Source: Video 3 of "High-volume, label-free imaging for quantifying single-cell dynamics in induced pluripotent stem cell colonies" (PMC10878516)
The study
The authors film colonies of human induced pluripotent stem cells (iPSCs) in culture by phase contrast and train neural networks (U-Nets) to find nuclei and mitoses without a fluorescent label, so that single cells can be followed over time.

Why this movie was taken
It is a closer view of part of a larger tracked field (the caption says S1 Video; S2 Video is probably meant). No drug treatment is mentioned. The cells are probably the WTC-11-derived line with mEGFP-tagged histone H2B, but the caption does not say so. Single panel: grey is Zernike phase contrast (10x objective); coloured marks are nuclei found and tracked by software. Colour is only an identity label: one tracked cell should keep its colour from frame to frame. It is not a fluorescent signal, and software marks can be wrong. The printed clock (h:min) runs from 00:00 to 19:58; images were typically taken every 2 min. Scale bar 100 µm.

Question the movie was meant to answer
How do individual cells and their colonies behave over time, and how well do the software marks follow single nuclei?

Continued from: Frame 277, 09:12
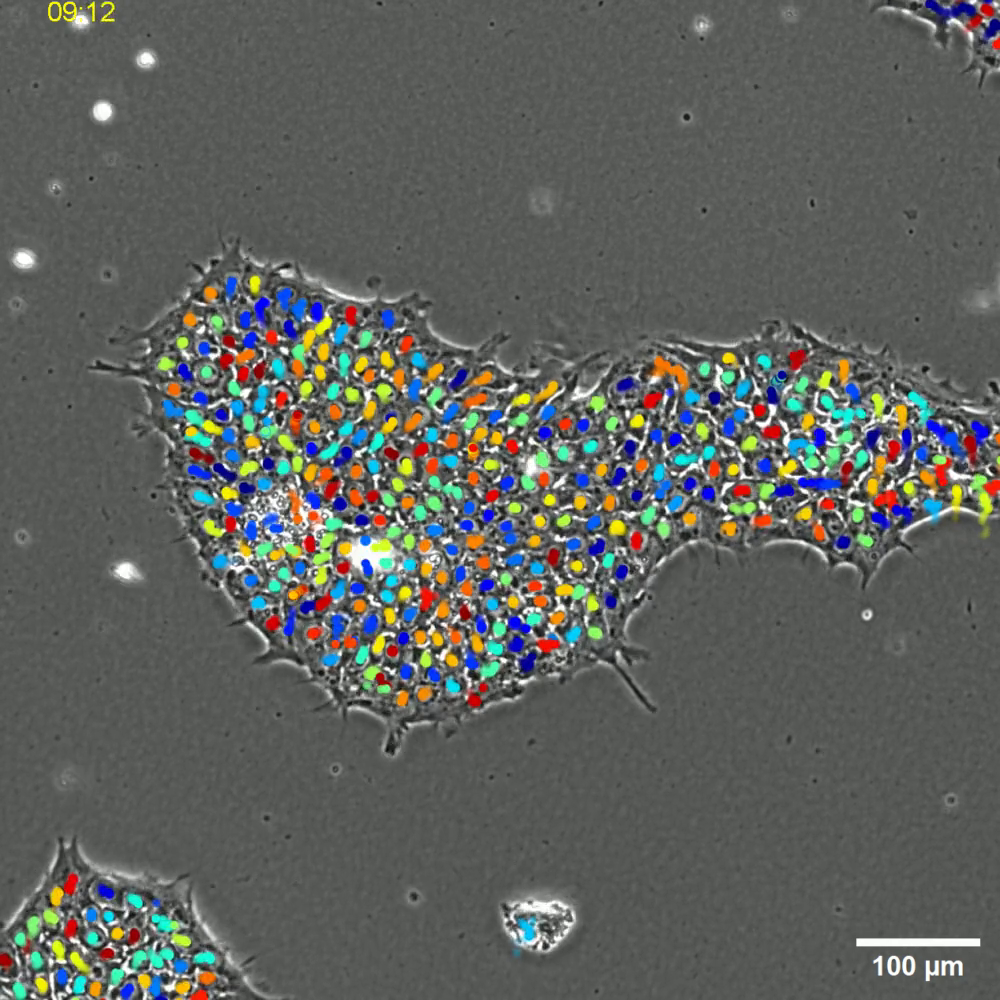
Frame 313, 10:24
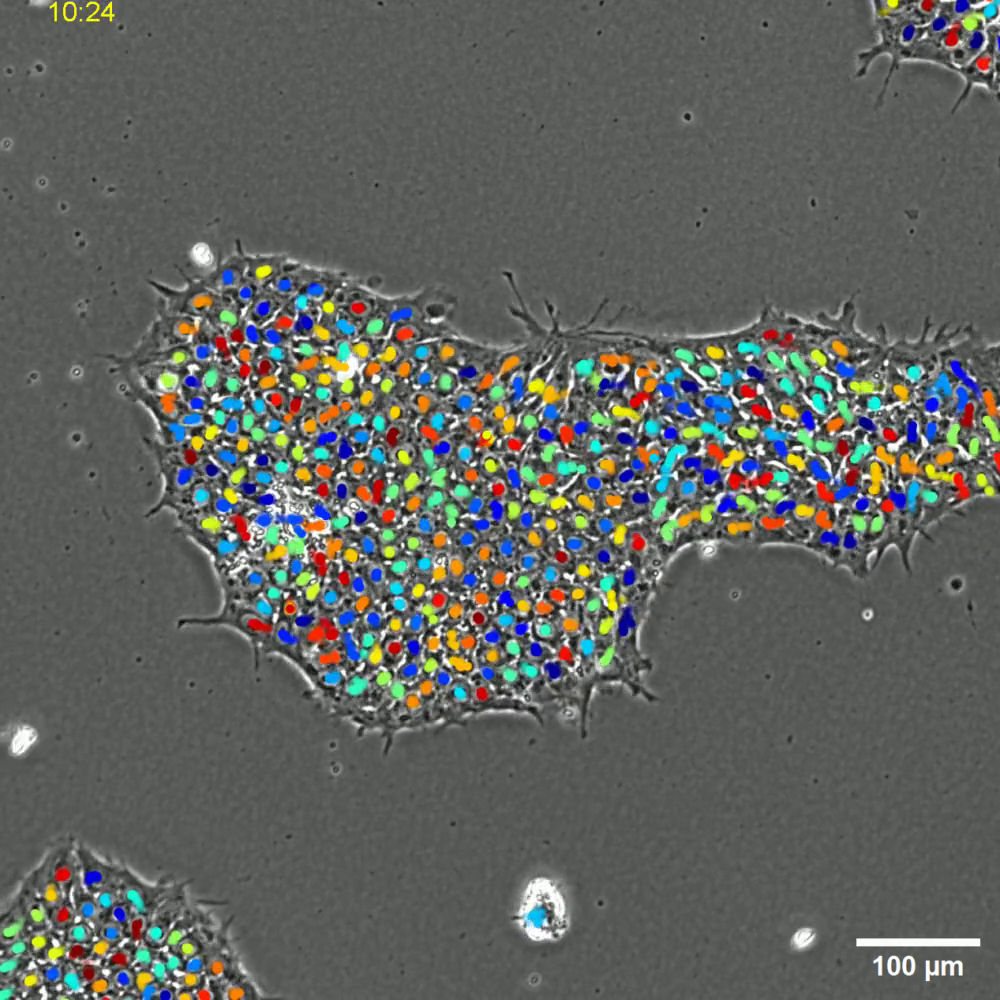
The fused tissue fills its upper concavity while the larger colony advances at the lower right. At the neck, spiky lamellae give way to a nearly straight edge, and by 09:48 long, straight processes, some reaching about 50 µm, fan out from one spot. Seams behind converge there, so this is probably a shared, load-bearing anchor; the processes could be filopodia or retraction fibres left by a thinning lamella.

The lower-right process disappears by 09:36, yet nearby nuclei move about 15-20 µm outward, leaving parallel paths, and the flank follows into a squarer corner. That favours collective crawling along its direction rather than recoil. At the lower left, a new process extends by about 10:12.

The smaller colony's arm now widens rather than shifting sideways: its upper edge gains about 20-30 µm while its lower edge holds or edges outward. Where the arm meets the neck, a cell divides: its mark becomes two between about 09:46 and 09:50, as the authors' mitosis classifier (S1 Video) also reports.

The left granular patch persists. The intense body had gone by 09:24, supporting a floating object. The isolated clump becomes compact again by 10:12, so its reattachment failed.

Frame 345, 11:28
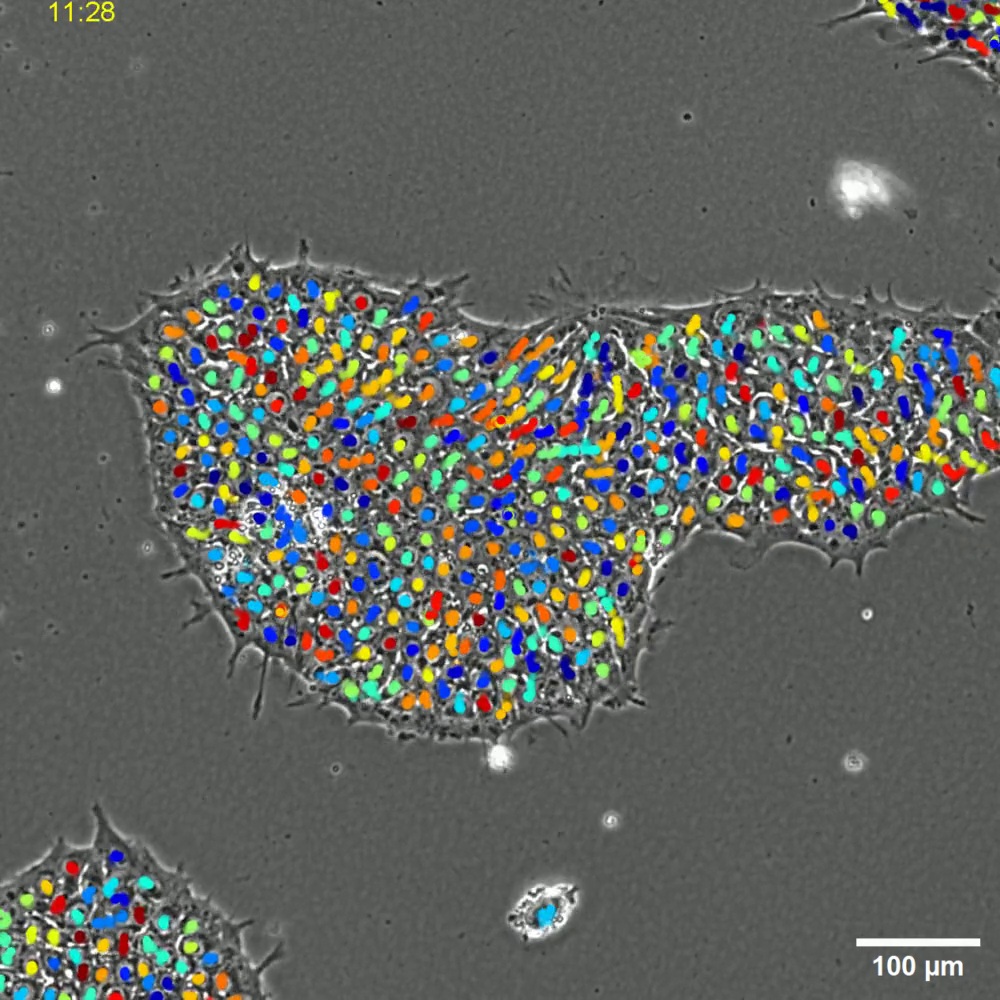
The fused tissue is pulling cells toward the neck's upper anchor while gaining ground around much of its rim. The upper edge at the anchor advances about 20 µm, and after 10:46 its long processes shorten to faint stubs, consistent with cells advancing as they replace old adhesions. Behind it, larger-colony nuclei move roughly 15-20 µm toward the anchor; by 11:28, their elongated paths and bright seams converge there. Contraction transmitted through cadherin junctions, together with crawling, probably drives this flow; cells pushed from behind could contribute.

The smaller colony's arm keeps widening: its upper edge gains about 20 µm while its lower edge largely holds. At the lower left, the tapered process is lost, yet the flank fills out and a new spike forms further down, so losing a tip need not cost the sheet ground.

The left granular patch persists. The isolated clump becomes angular by 10:56, then elongated and spiky, so the failed attachment noted earlier was only temporary.

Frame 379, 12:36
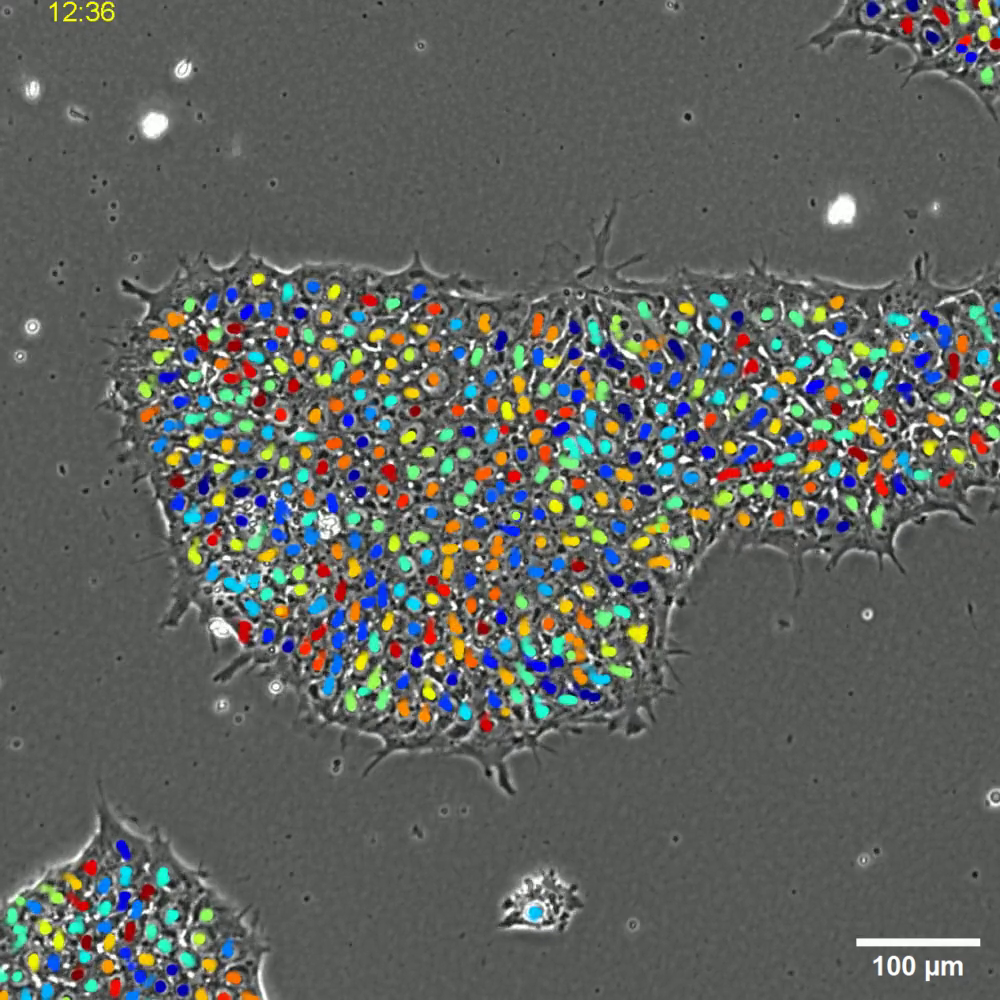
The fused tissue has almost erased its upper concavity, and the pull behind the neck is easing. Between the larger colony's upper lobe and the anchor, the edge advances about 25 µm. Nuclei still leave long paths converging there at 11:40, but by about 12:02 most have shortened to dots, so the flow was transient. As the margin flattened, line tension and unbalanced contraction probably dropped; adhesion turnover at the anchor could also explain it. Edge cells still probe: a new branched process extends about 50 µm from the anchor between roughly 12:14 and 12:36.

The larger colony loses its pointed upper-left tip, yet the flank below moves outward about 20-25 µm, again showing that losing a tip need not cost ground. Its lower right side also advances, the lower neck corner fills in, and a thick process persists at the bottom. By 12:36, elongated paths near the lower rim suggest that movement is shifting there.

The isolated clump rounds partly near 12:02, then flattens into a ruffled fan with one nearly straight side, consistent with steadier adhesion than before.

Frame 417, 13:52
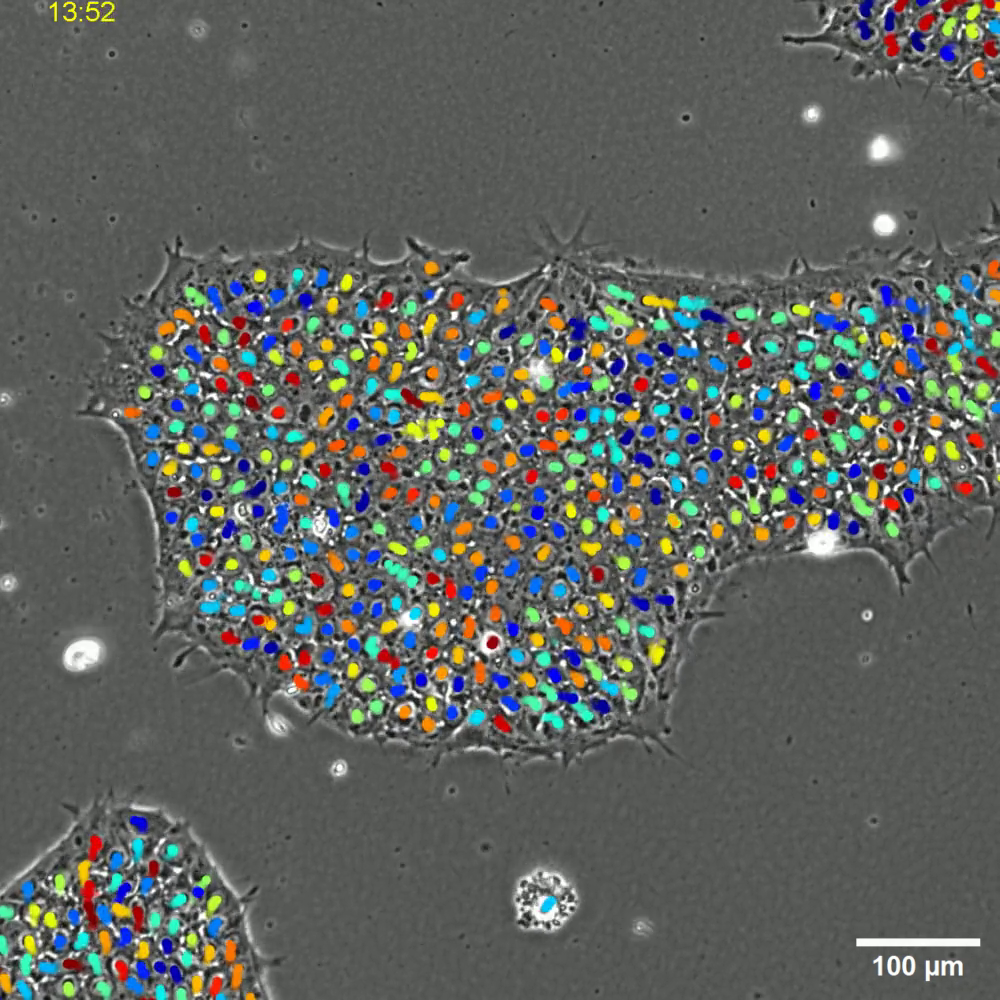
The fused tissue is now filling its lower neck corner, while pull toward the upper anchor returns along a different path. At the lower corner the margin advances about 25-30 µm and nuclei behind follow by roughly 15-20 µm, so cell bodies move with the lamella. Crawling coupled through cadherin junctions probably does this, as it did on the upper side.

The upper anchor is remodelled: its branched process shrinks by about 13:02, and a new fan forms roughly 30 µm nearer the larger colony's upper lobe. Rim nuclei of the neck then slide about 20 µm toward it, leaving paths parallel to the edge. This tangential flow suggests contraction along the margin, so the earlier easing was only a pause.

The larger colony draws out a left-hand corner by 13:26 and fills its lower-left flank; its thick bottom process disappears with little ground lost.

The isolated clump loses its straight side and becomes round but still broad, weakening the suggestion of steadier adhesion. One haloed, rounded profile in the larger colony could be mitotic, dying or debris.

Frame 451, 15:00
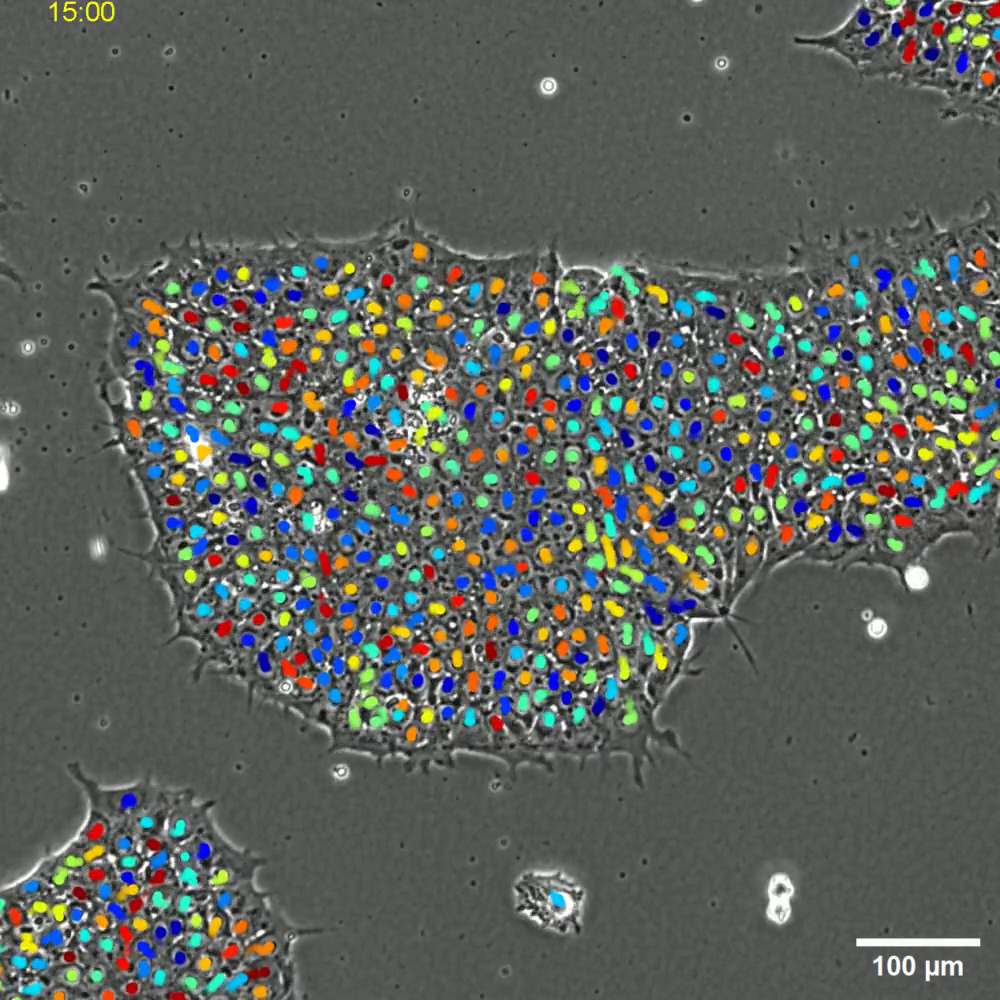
The fused tissue shifts its pull from the upper anchor to a new one at the lower neck corner. Around 14:26 the upper-central cells leave long paths perpendicular to the rim, and nuclei and the tissue around them move roughly 15 µm outward. By 15:00 these paths have shortened and the anchor's fan is gone. At the lower corner a spiked attachment now extends processes up to about 50 µm; bright concave edges flank it and paths converge on it, suggesting shared contractile load, with crawling probably contributing.

The larger colony loses its left-hand corner by 14:38 but gains a new one higher up, where nuclei follow. The lower-left colony surges similarly, with long parallel paths around 14:14-14:26, then broadens.

A new granular patch spreads to about 50 µm; fragmented marks there preceded it, so tracking may sense early disruption or simply fail. The haloed profile vanished by 14:04, leaving one unchanged mark, so passing debris is likelier than mitosis. The isolated clump shrinks to an angular, spiky shape.

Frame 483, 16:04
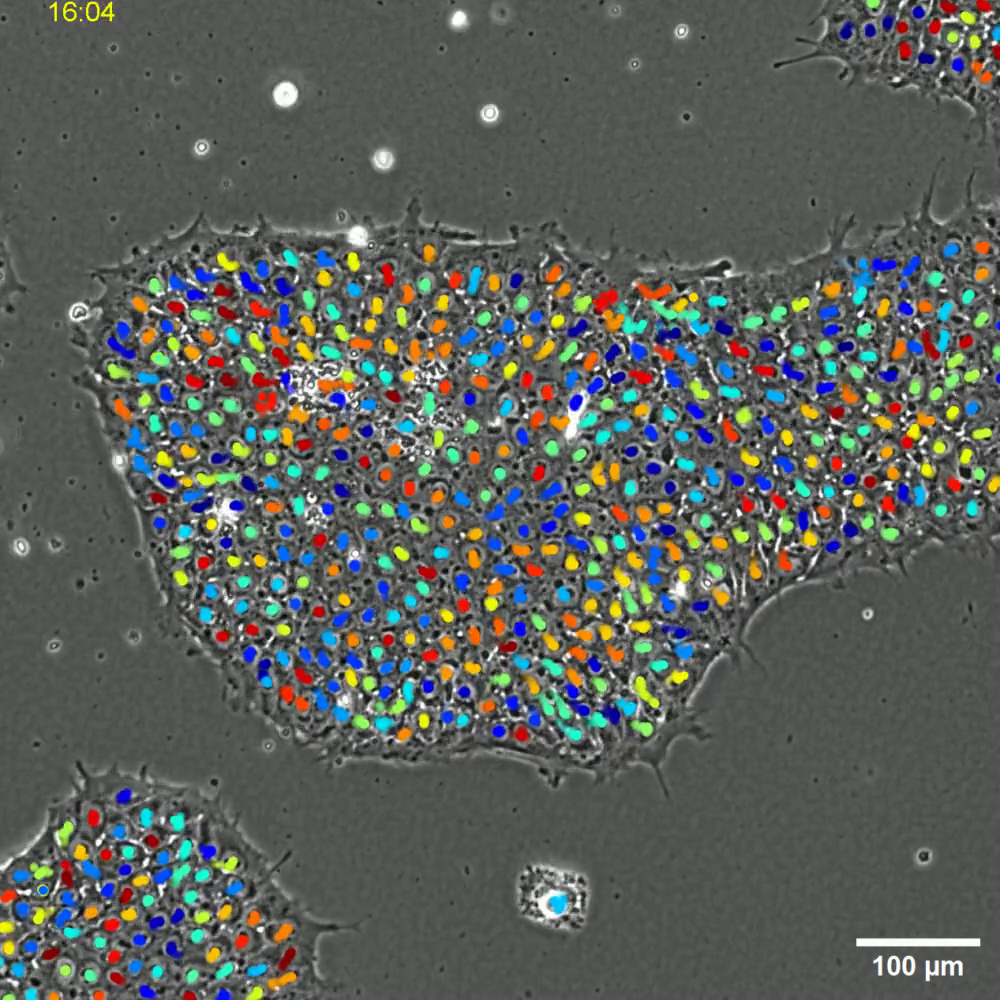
The fused tissue converts its lower-neck anchor into occupied ground and redirects movement toward the larger colony's left flank. The concave edge below the anchor fills in early, and rim nuclei there follow by roughly 15-20 µm. Its long processes shrink to short spikes, and the paths that converged there have mostly shortened by 15:22. This repeats the upper-side sequence and fits cells crawling in until unbalanced tension falls; anchor turnover could also ease the pull. The left flank advances about 20 µm with nuclei behind it, and by 16:04 many upper-left paths are elongated, suggesting coupled migration.

A second granular patch appears about 90 µm from the existing one around 15:22 and is bright by 15:32, again with long or fragmented marks. Death, extrusion or settled debris could explain both; nuclei still marked among the granules suggest that some cells survive, but these marks could be wrong.

The isolated clump stays flattened and keeps one mark, so its current adhesion looks steadier.

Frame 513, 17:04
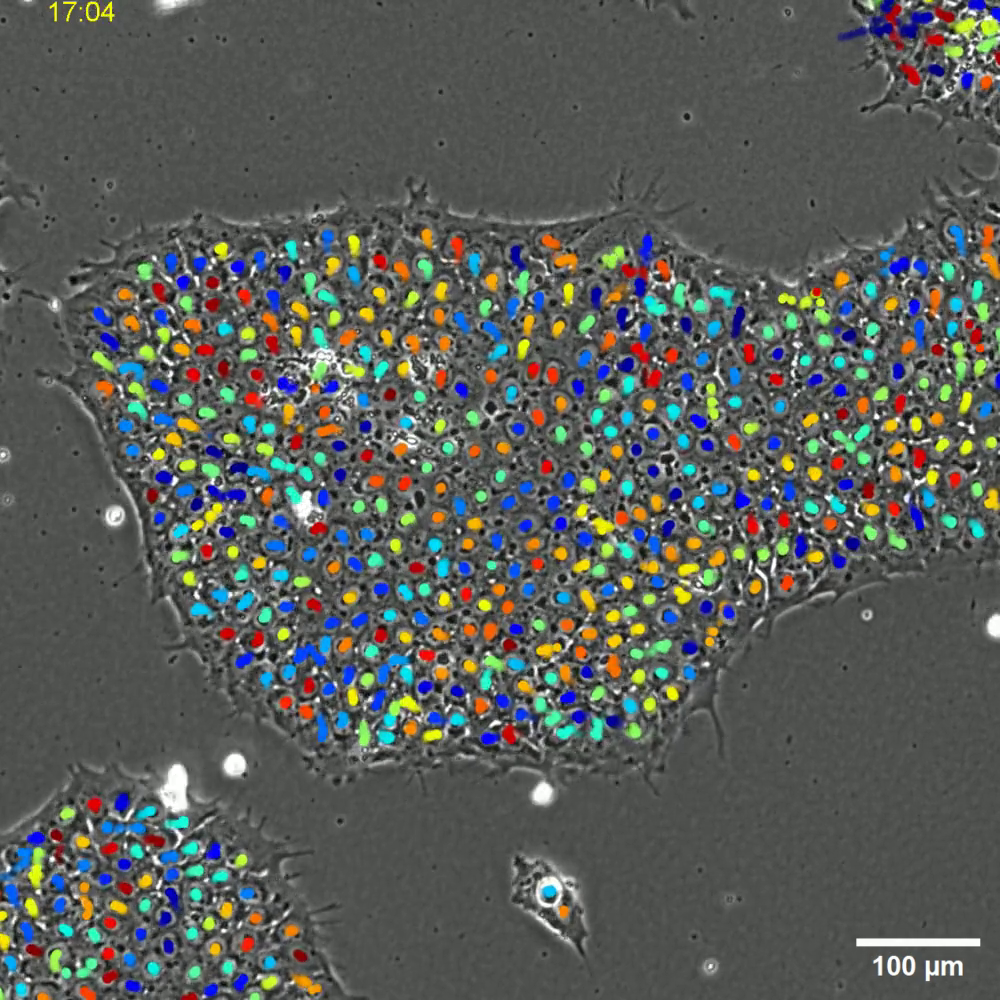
The fused tissue reopens the upper concavity it had nearly erased, because part of the rim surges while the neck holds. From about 16:14, cells beside the larger colony's upper lobe leave long paths toward the rim. By 17:04 its edge has gained roughly 40 µm, with nuclei following and a fan of processes at the apex. The neck's edge scarcely advances, becoming a bright, curved notch from about 16:34. A renewed anchor probably concentrates contraction and crawling there.

The larger colony's left flank sends out a longer process by about 16:24, and nearby nuclei follow by roughly 15-20 µm; the bright concave edge below suggests that it bears load. Conversely, the upper-right colony loses its long process and retracts about 40 µm, with long paths by 16:44, one across bare substrate. Released adhesion and recoil fit best.

The isolated clump elongates while its first mark stays in a bright, rounded body, and a second mark appears in the flattened part by 16:54. Rounding that lasts the whole interval without splitting is long for a mitosis, so a rounded cell beside at least one spread cell is likelier than division, though false detection is possible.

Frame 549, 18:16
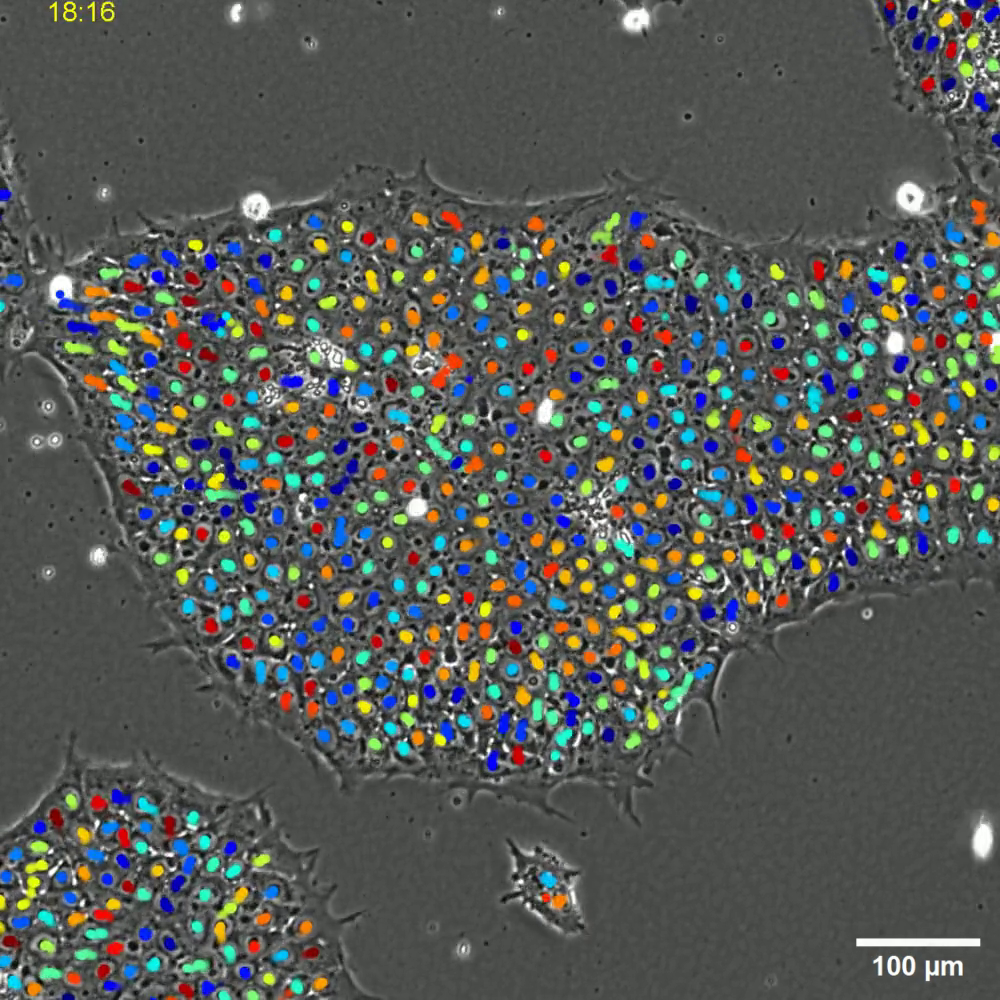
The larger colony is joining a third colony entering from the left field edge, repeating the earlier merger. By 17:28 processes from its left corner meet that colony's spiky front, and by 17:40 they form a thicker bridge with bright, concave margins. Nuclei behind it then leave long, parallel paths and move about 25-30 µm toward the partner, whose own marked nuclei come into view. Crawling plus contraction through new cadherin contacts probably drives this; the cell-body movement following contact supports load-bearing, but doesn't prove it.

At the other end, the upper-right colony sends processes out again after its recoil and meets the smaller colony's arm: a thin strand spans the gap by about 17:46, and a narrow bridge stands at 18:16. The neck refills the reopened upper notch by roughly 20-25 µm, mostly before 17:40, so the lag behind the upper lobe was temporary.

A granular patch appears right of the colony's centre by 17:40 and persists, so such disturbances recur in new places. The isolated clump becomes angular and spiky. Its bright rounded body flattens away around 18:12-18:16, just as a small third mark appears beside it; a rounded cell spreading could expose another nucleus, but a division or a false detection is still possible.

